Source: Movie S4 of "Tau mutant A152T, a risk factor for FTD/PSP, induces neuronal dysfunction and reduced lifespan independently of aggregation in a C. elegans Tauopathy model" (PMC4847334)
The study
The authors express human tau (2N4R, the longest brain isoform) in all neurons of the nematode C. elegans, using the snb-1 promoter. They compare wild-type tau with tau carrying A152T, a variant found in patients with frontotemporal dementia and related disorders, each in a lower- and a higher-expressing line.

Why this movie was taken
It is one of four thrash-assay movies, one per tau line. This one shows the higher-expressing A152T line (TauAT-hi) as day-1 adults in M9 buffer. In the assay, worms are put in 20 µl of buffer on a glass slide, left to settle for 1 min, and body bends are counted for 30 s. The view is a single panel with several whole worms, dark against a pale background; no fluorescent marker is seen. No clock or scale bar is printed, and the frame interval is not stated. Many frames are repeats (717 frames, about 195 distinct).

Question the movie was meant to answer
How do day-1 adult worms of this line move in liquid, and how often do they bend their bodies?

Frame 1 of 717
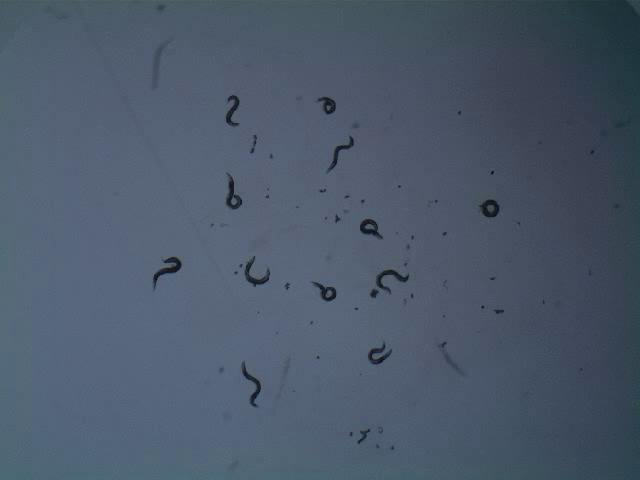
A healthy adult worm swims by bending its body in the dorsoventral plane: dorsal and ventral body-wall muscles shorten in turn. Cholinergic motor neurons excite muscle on one side while GABAergic neurons relax the opposite side, and stretch feedback helps carry the bend along the body. In healthy young adults in buffer, this circuit is known to give alternating C-shaped bends, over four thrashes per second, or about two full cycles (PMC2729753). Here every neuron should carry A152T human tau, a microtubule-binding protein, from before adulthood, so the thrash count tests how well the whole circuit drives muscle. It cannot by itself separate neuron loss, poor axonal transport or weak synapses.

Twelve worms are in view, and their postures are already uneven. Around five are curled so tightly that part of the body closes into a loop, one of them almost a complete ring, whereas others hold S-shapes or open C-shapes. Muscle can therefore still contract strongly, but in the looped animals one side appears to dominate along much of the body. Coiling is often seen in mutants with abnormal cholinergic signalling (PMC10163325), so unbalanced excitation and inhibition is a plausible guess. A single frame cannot tell a held coil from a passing deep bend, and worms of the lower-expressing wild-type tau line also close into brief loops as they swim. The question is whether these bodies uncurl and reverse.

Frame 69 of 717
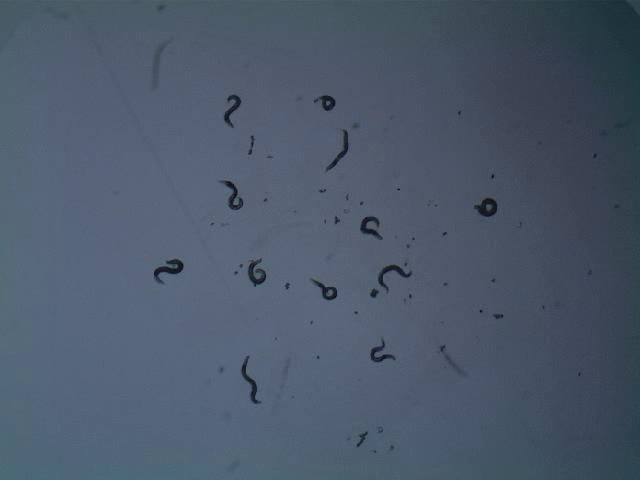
These worms are not thrashing: over this stretch none completes a full alternating bend cycle. If the movie spans roughly the 30 s count, about 3 s have passed, in which a healthy day-1 adult would be expected to bend about ten times.

The circuit is not silent, though. One S-shaped worm gradually straightens its middle, and then the bend at its tip extends inward, so a region that had curved one way now curves the other: it can still switch the active muscle side and shift a bend along the body, but slowly. The open C-shaped worm keeps tightening on the same side into a curl, one looped worm begins to open only at the end, and another bends its free end while its bulk stays curved. The ring-like worm at the far right and two other coiled worms hold their loops with little change, which favours held coils over passing deep bends.

Muscle still shortens and relaxes, so the weak point is probably rhythm and alternation in the motor circuit. Muscle stiffness or poor health could also contribute.

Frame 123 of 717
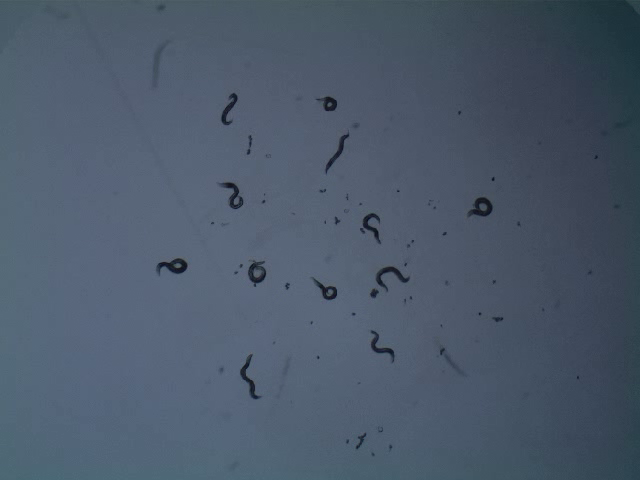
The motor circuit is still producing slow changes of posture rather than thrashing. If the movie spans about 30 s, this stretch is a little over 2 s, time for roughly four healthy swim cycles, yet no worm completes one. Most postures change gradually from one image to the next, which argues against fast bends being missed.

Coiling is renewed as well as held: one S-shaped worm deepens a bend until it closes into a loop, and a half-curled worm tightens into a ring. The ring-like worm at the far right loosens abruptly, then closes again around a longer free end, so its coil is held but not locked. The lower looped worm with a straight free end, the uppermost loop and the arched worm hardly change.

Elsewhere, a U-shaped worm opens into a wave, and another relaxes the hook at one end while bending the other. Local muscle relaxation therefore still works. Probably the circuit switches sides too seldom, letting bends overshoot into coils; which neurons fail cannot be told here.

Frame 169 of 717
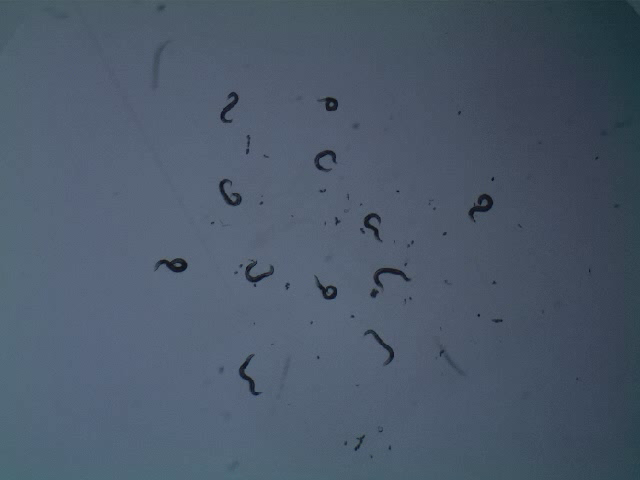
Motor drive in these worms can release a coil and switch sides, but still does not build a swimming rhythm. The half-curled worm that had just closed into a ring barely changes at first, then opens into a U within about 0.3 s if the movie spans 30 s, and largely holds that new shape. The muscle that kept it coiled can therefore relax quickly, so fixed stiffness is a poor explanation for this animal. The rightmost ring also loosens late, into a hook with a longer free end.

The nearly straight worm bends progressively into a tight C on one side. Another worm reverses its free end, until that end curls the same way as the loop at its opposite end. The S-shaped worm at the lower right flattens one bend. Several others, including the leftmost looped worm, hardly change.

No animal completes an alternating cycle in roughly 2 s. Bends probably start and stop locally without reliably triggering the opposing bend, though a synaptic and a neuronal defect would look alike here.

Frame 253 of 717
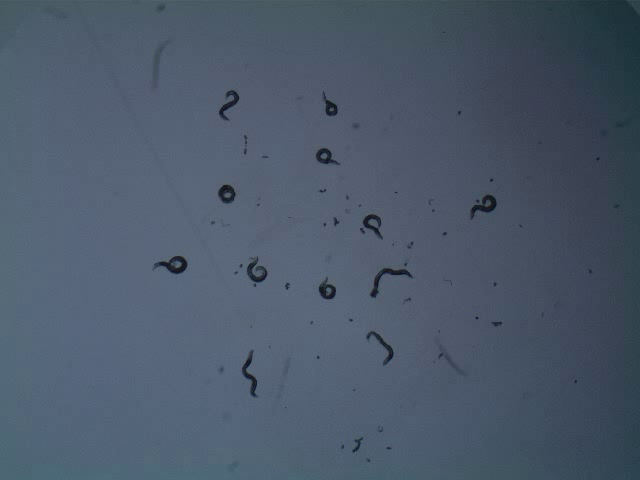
The motor circuit now drives several worms deeper into coils instead of into the opposing bend. The C-shaped worm closes into a ring within about 1 s if the movie spans 30 s, and the worm that had curled both ends the same way winds into a doubled loop within about 1.5 s; both then hold for about 2 s. The worm that had opened into a U curls again, then loosens at one end while its other end winds inward.

Body-wall muscle can therefore shorten on this time scale; what these worms do not show is the switch to the opposite side. Because the pressurised body and elastic cuticle tend to straighten a worm, a held coil probably needs sustained one-sided contraction, from prolonged excitation or weak relaxation of that side.

Local control survives: one looped worm swings its free end while its loop stays shut, and the arched worm slowly relaxes its end bend. Still, in about 3.5 s no worm completes a thrash.

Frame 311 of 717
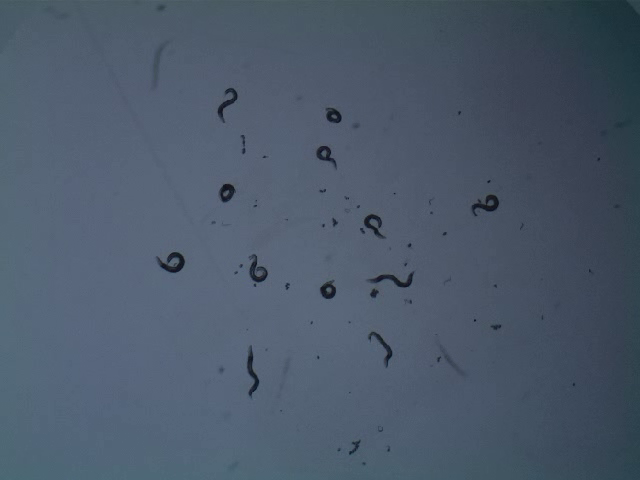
The motor circuit can still pass contraction to the opposite side, but only in few animals. The arched worm gives the clearest case: it opens its arch slowly, then within about 0.6 s if the movie spans 30 s it swings one end outward and hooks the other end the opposite way, ending as a shallow wave. A healthy worm would fit about one full swim cycle into that swing, and here it is one change of shape, not a repeated beat. The wavy worm at the lower left also flattens its bends until it is only shallowly waved.

Elsewhere, one-sided drive spreads to ends that had been free. The leftmost worm's free end joins the curvature of its loop, so its body becomes one open spiral, and the uppermost looped worm pulls its free end in within about 0.5 s. The lower looped worm winds in more gradually. The rightmost worm briefly draws its free end toward its loop, then bends it back, whereas the doubled coil mostly holds.

Fast winding beside rare switching again suggests muscle can contract adequately but alternation fails, probably upstream in the motor circuit.

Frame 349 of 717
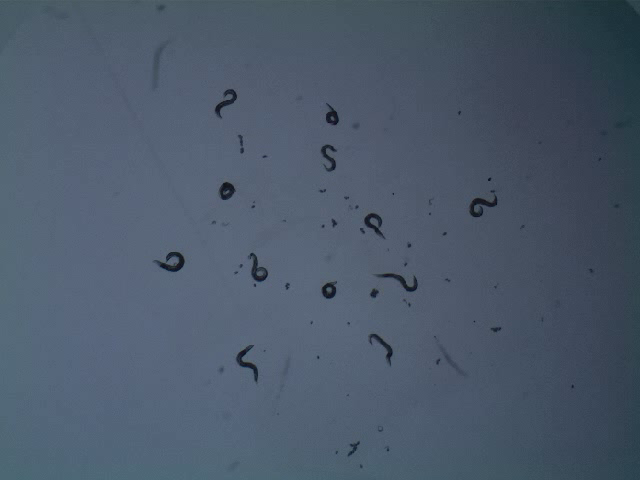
Motor drive in these worms can launch a bend quickly, but does not follow it with the opposing one. The shallowly waved worm at the lower left folds into a sharp bend within about 0.3 s if the movie spans 30 s, then holds it for about 1 s, when a healthy worm would have reversed repeatedly. Here the bend itself is fast and the delay comes before the next one.

Two coils also release. The worm below the uppermost ring opens its loop while its free end curls the opposite way, becoming an S over about 1 s. The rightmost worm unwinds one end as the other winds in, so contraction shifts along the body without becoming a repeating wave. The uppermost worm frees only a tip, and the two closed rings barely change.

Muscle can therefore shorten and relax, which again points upstream. Weak rhythm generation or poor coupling between motor neurons would both fit.

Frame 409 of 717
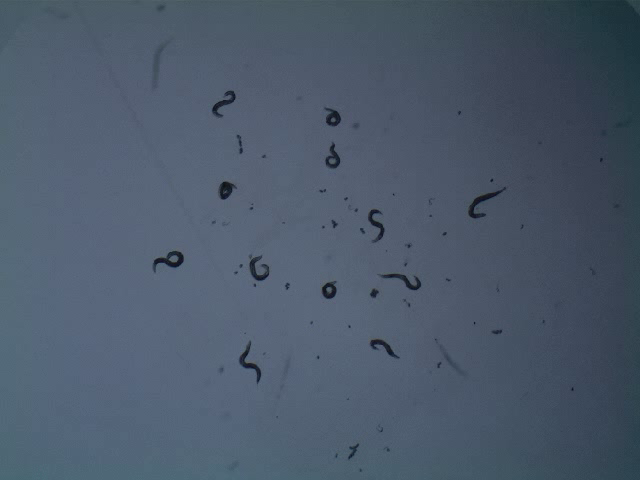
Motor circuits in several worms now release one coil and set up another curve, then stall instead of beating. The worm below the uppermost ring shows this best: its S holds briefly, then its lower end folds into a loop within about 0.5 s if the movie spans 30 s, and the loop then holds for over 1.5 s. The central looped worm does the reverse, opening into an S, and the rightmost worm unwinds into a J with one end almost straight. The half-curled worm also loosens its loop. The leftmost worm keeps its loop while its free end bends the opposite way, so neighbouring body regions can contract on opposite sides.

Most of these changes come in the first half of the interval. Long pauses after them suggest the circuit often settles into a fixed pattern of drive, perhaps because stretch feedback or inhibition fails to end each bend. The lower closed ring barely changes, and no worm completes a repeated cycle in about 2.5 s. Muscle relaxation is evidently possible in many animals, but its timing is not rhythmic.

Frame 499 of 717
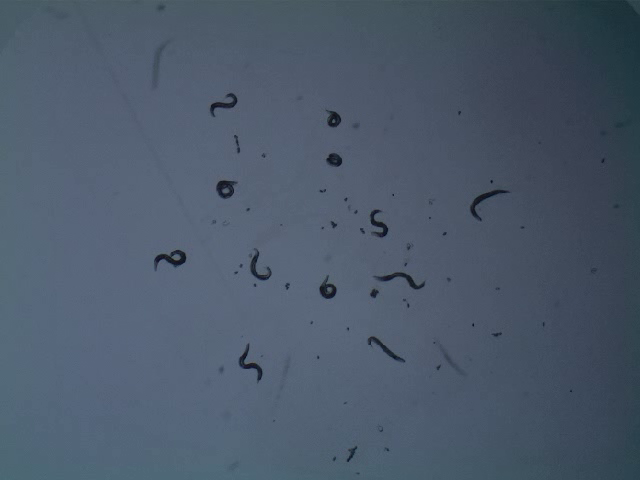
Release of contraction is now more common than coiling, but the opposing bend seldom follows. The half-curled worm shows this most clearly: it tightens into a nearly closed loop and holds it, then opens into a hook only in the last half second or so if the movie spans 30 s. The loop itself does not reverse, and only the opposite tip curves the other way. The rightmost worm opens its hooked end into a shallow arc within about 0.6 s, and the folded worm at the lower right largely straightens and stays so. Such openings need no active contraction of the opposite side, since the elastic cuticle could straighten the body once drive falls.

The wave-shaped worm does a little more, opening its hooked end while its formerly straight half arches. The long-held lower ring frees one end but keeps its loop shut. Against this trend, the worm below the uppermost ring pulls in its free end and stays closed, and the central S-shaped worm winds one end tighter.

No worm repeats a bend cycle, so drive probably ends without reliably triggering the opposite side.

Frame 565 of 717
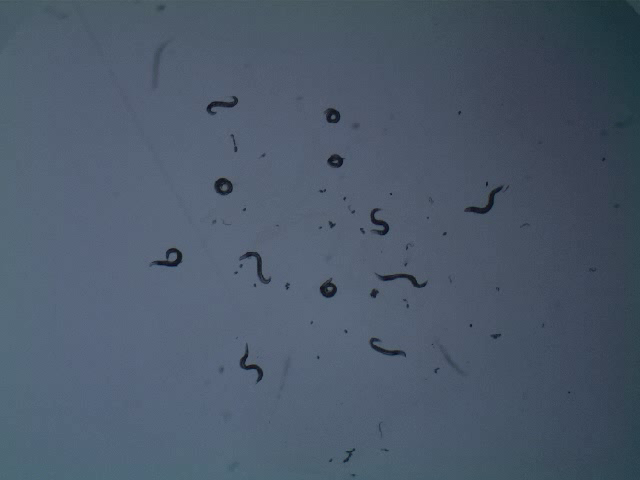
Motor circuits in a few worms now do bring in the opposing bend, which elastic recoil alone could not produce. The nearly straight worm at the lower right replaces its small end-hook with a deeper one on the opposite side within about 0.3 s if the movie spans 30 s; cuticle elasticity could not carry it past straight, so muscle there was probably actively driven. Its tip looks foreshortened midway, so some rolling of the body may add to the change. The rightmost worm passes through nearly straight and curves its lower half the other way, over nearly 2 s. The half-curled worm unwinds one end while the opposite end bends, as if curvature were shifting along the body.

None of these switches is followed by a return beat in about 2.8 s: the worm at the lower right just loosens its new bend. Meanwhile three coiled worms draw in their free ends, and the central S-shaped worm hardly changes. Excitation of both sides is thus available, but probably not coupled into a repeating cycle; which neurons are at fault remains unknown.

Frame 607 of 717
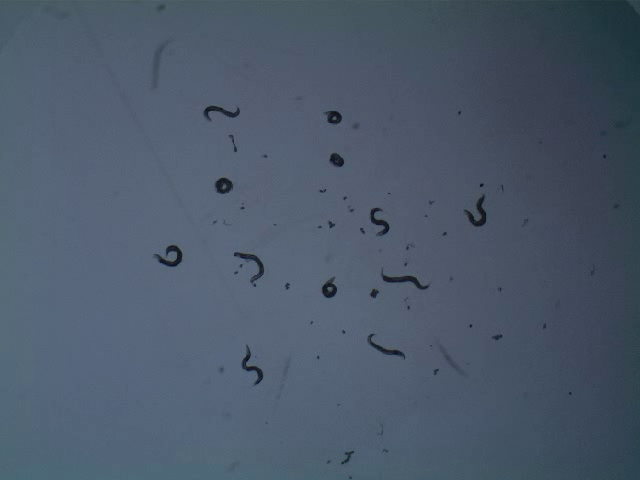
Motor circuits here can extend a reversal into a deep bend, but still do not answer it with a return beat. The rightmost worm keeps contracting the side it had just switched to, drawing its lower half into a narrow U over about 1 s if the movie spans 30 s; it then loosens slightly without bending back.

The half-curled worm, hooked at its upper end, reverses its lower end more gradually, turning an S into one continuous C-like curve. The opposing muscle is therefore recruited, yet the result is the same side active along most of the body. The leftmost worm springs its loop partly open, then brings its free end into the same curvature. The formerly arched worm is faster: one end flips upward late, within about 0.3 s.

The compact coils and the central S-shaped worm barely change, and the worm at the lower right only loosens its hook. Such local switching beside long holds again suggests bends are driven region by region, probably without a shared rhythm, though weak synapses or sick neurons could both cause this.

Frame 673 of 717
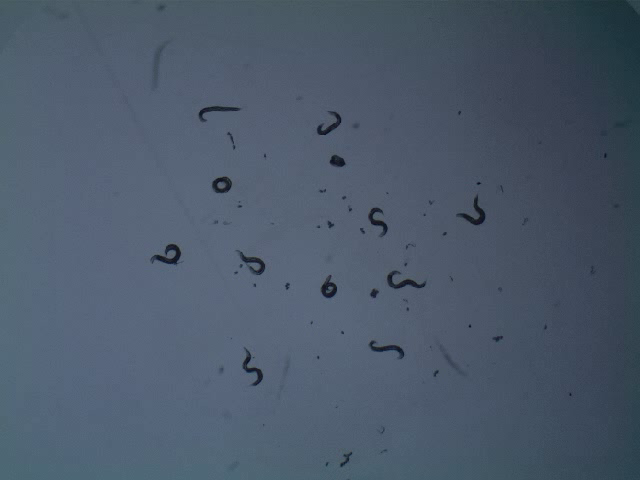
Motor drive that had held a coil for much of the movie can collapse abruptly. The uppermost ring stays shut for about 2 s if the movie spans 30 s, starts to shift, then springs into an open C in under 0.5 s. Its curvature stays on the same side, so loss of one-sided drive plus elastic recoil of the cuticle could explain the opening without an opposing contraction. This strengthens the case that such coils are actively held, rather than locked by stiff muscle.

Other circuits keep contracting one region slowly. The half-curled worm draws its lower end in until it closes a loop, while its upper end turns outward. The formerly arched worm deepens the end it had just flipped into a tight hook, and the worm at the lower right relaxes one end as it bends the other. The worm at the upper left straightens half its body, and the rightmost loosens its U late.

Several coiled and S-shaped worms barely change, and none completes a repeated thrash. Probably each bend ends on its own local timing; the responsible neurons remain unidentified.

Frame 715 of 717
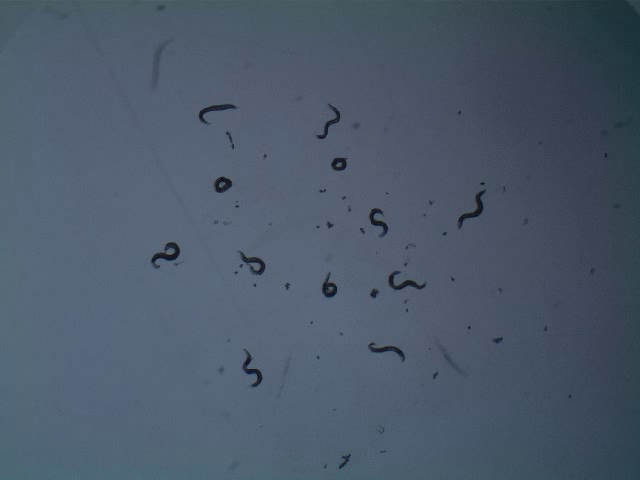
The motor circuit does produce a return bend, but far too late for a swim cycle. The rightmost worm holds its U at first, then swings its lower end out within about 0.3 s if the movie spans 30 s, and that end goes on to bend the opposite way, leaving an S. The reply comes about 4 s after the U was deepest, and only in part of the body.

The worm that had sprung from a ring into a C adds a counter-bend in its lower half over about 1 s. Its opening may have been recoil, but this bend probably needs muscle on the opposite side. The leftmost worm loosens its loop and the compact coil opens its centre slightly, while the other ring and the central S-shaped worm mostly hold.

Overall, this line shows scattered, isolated bends rather than thrashing. Alternation survives, but its timing and coordination probably fail; movement alone cannot identify how A152T tau causes this, and one movie cannot compare it with wild-type tau.

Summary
Swimming needs dorsal and ventral body-wall muscle to shorten in turn, driven by cholinergic excitation and GABAergic relaxation, with stretch feedback spreading each bend. In these worms, whose neurons should all carry A152T tau, that alternation mostly fails. Twelve adults begin as coils, S-shapes and open Cs (frame 1). If the movie spans 30 s, which its length at 24 frames per second would fit, the rightmost ring has partly opened by about 7 s (frame 169), while another worm, looped at one end from the start, winds into a doubled coil by about 9 s and is still closed at the end. The lower looped worm never opens its loop. Near 24 s four animals are closed or nearly closed rings, while the rightmost worm passes through straight and curves the other way (frame 565). The uppermost ring springs open near 28 s and then adds a counter-bend; the rightmost worm returns its bend seconds late (frame 715). Muscle can shorten and relax within about 0.5 s, so the fault is probably in the timing of motor drive, upstream of contraction. All twelve worms stay within about half a body length of where they began.

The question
The movie answers how they move clearly, and bend frequency approximately. These worms coil, hold postures and make scattered local bends, without rhythmic thrashing. No worm completes a repeated alternating cycle; reversals are isolated and often confined to one end (frames 311, 565, 607 and 715). Counted as changes in the side of the mid-body bend, each worm reverses about zero to five times in the whole movie, against over four thrashes per second in healthy wild-type worms (PMC2729753). This is a rough count, because closed coils hide the bend, partial bends are hard to score and the time base is inferred. Scored the same way, the lower-expressing wild-type tau movie gave about 13 to 56 reversals per worm, the higher-expressing wild-type movie about 2 to 16, and the lower-expressing A152T movie zero to four. With one movie per line this is only suggestive, but near-stillness goes with both A152T lines.

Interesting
1. Coils last for seconds yet can open abruptly (frames 169 and 673). The loop itself is not the abnormal part: worms of the lower-expressing wild-type tau line also close into loops, but leave them within about 2.5 s, whereas several here stay closed for 8 s to the whole movie. This could mean sustained one-sided excitation or weak GABAergic inhibition. Weak inhibition alone may not be enough, since worms lacking GABA transmission still alternate, only more slowly and less evenly (PMC7986531). I am confident of the behaviour, but not of the cause. Calcium imaging of dorsal and ventral muscle during a coil, with aldicarb and levamisole responses, would test it.

2. Many worms hold S-shapes, and neighbouring regions curve oppositely (frames 349, 565 and 715). Normal swimmers also pass through an S-shape between C-bends (PMC10939432), so these may simply be swim cycles stalled midway. A failed crawl-to-swim switch, which other work links to serotonin and dopamine (PMC4277086), is a weaker guess. Confidence is low. Comparing the same worms on agar and in buffer, with amine treatment, would help; dopamine-dependent swimming paralysis, known from worms lacking the dopamine transporter (PMC4065251), should also be checked.

3. Worms of one line differ: three never form a lasting loop, one is looped throughout, and the central S-shaped worm barely changes after frame 565 whereas the rightmost keeps changing shape. Tau level, neuron damage or brief behavioural state could vary. Confidence is moderate. Repeated tracking of individuals, followed by tau staining and motor neuron counts, would separate these.

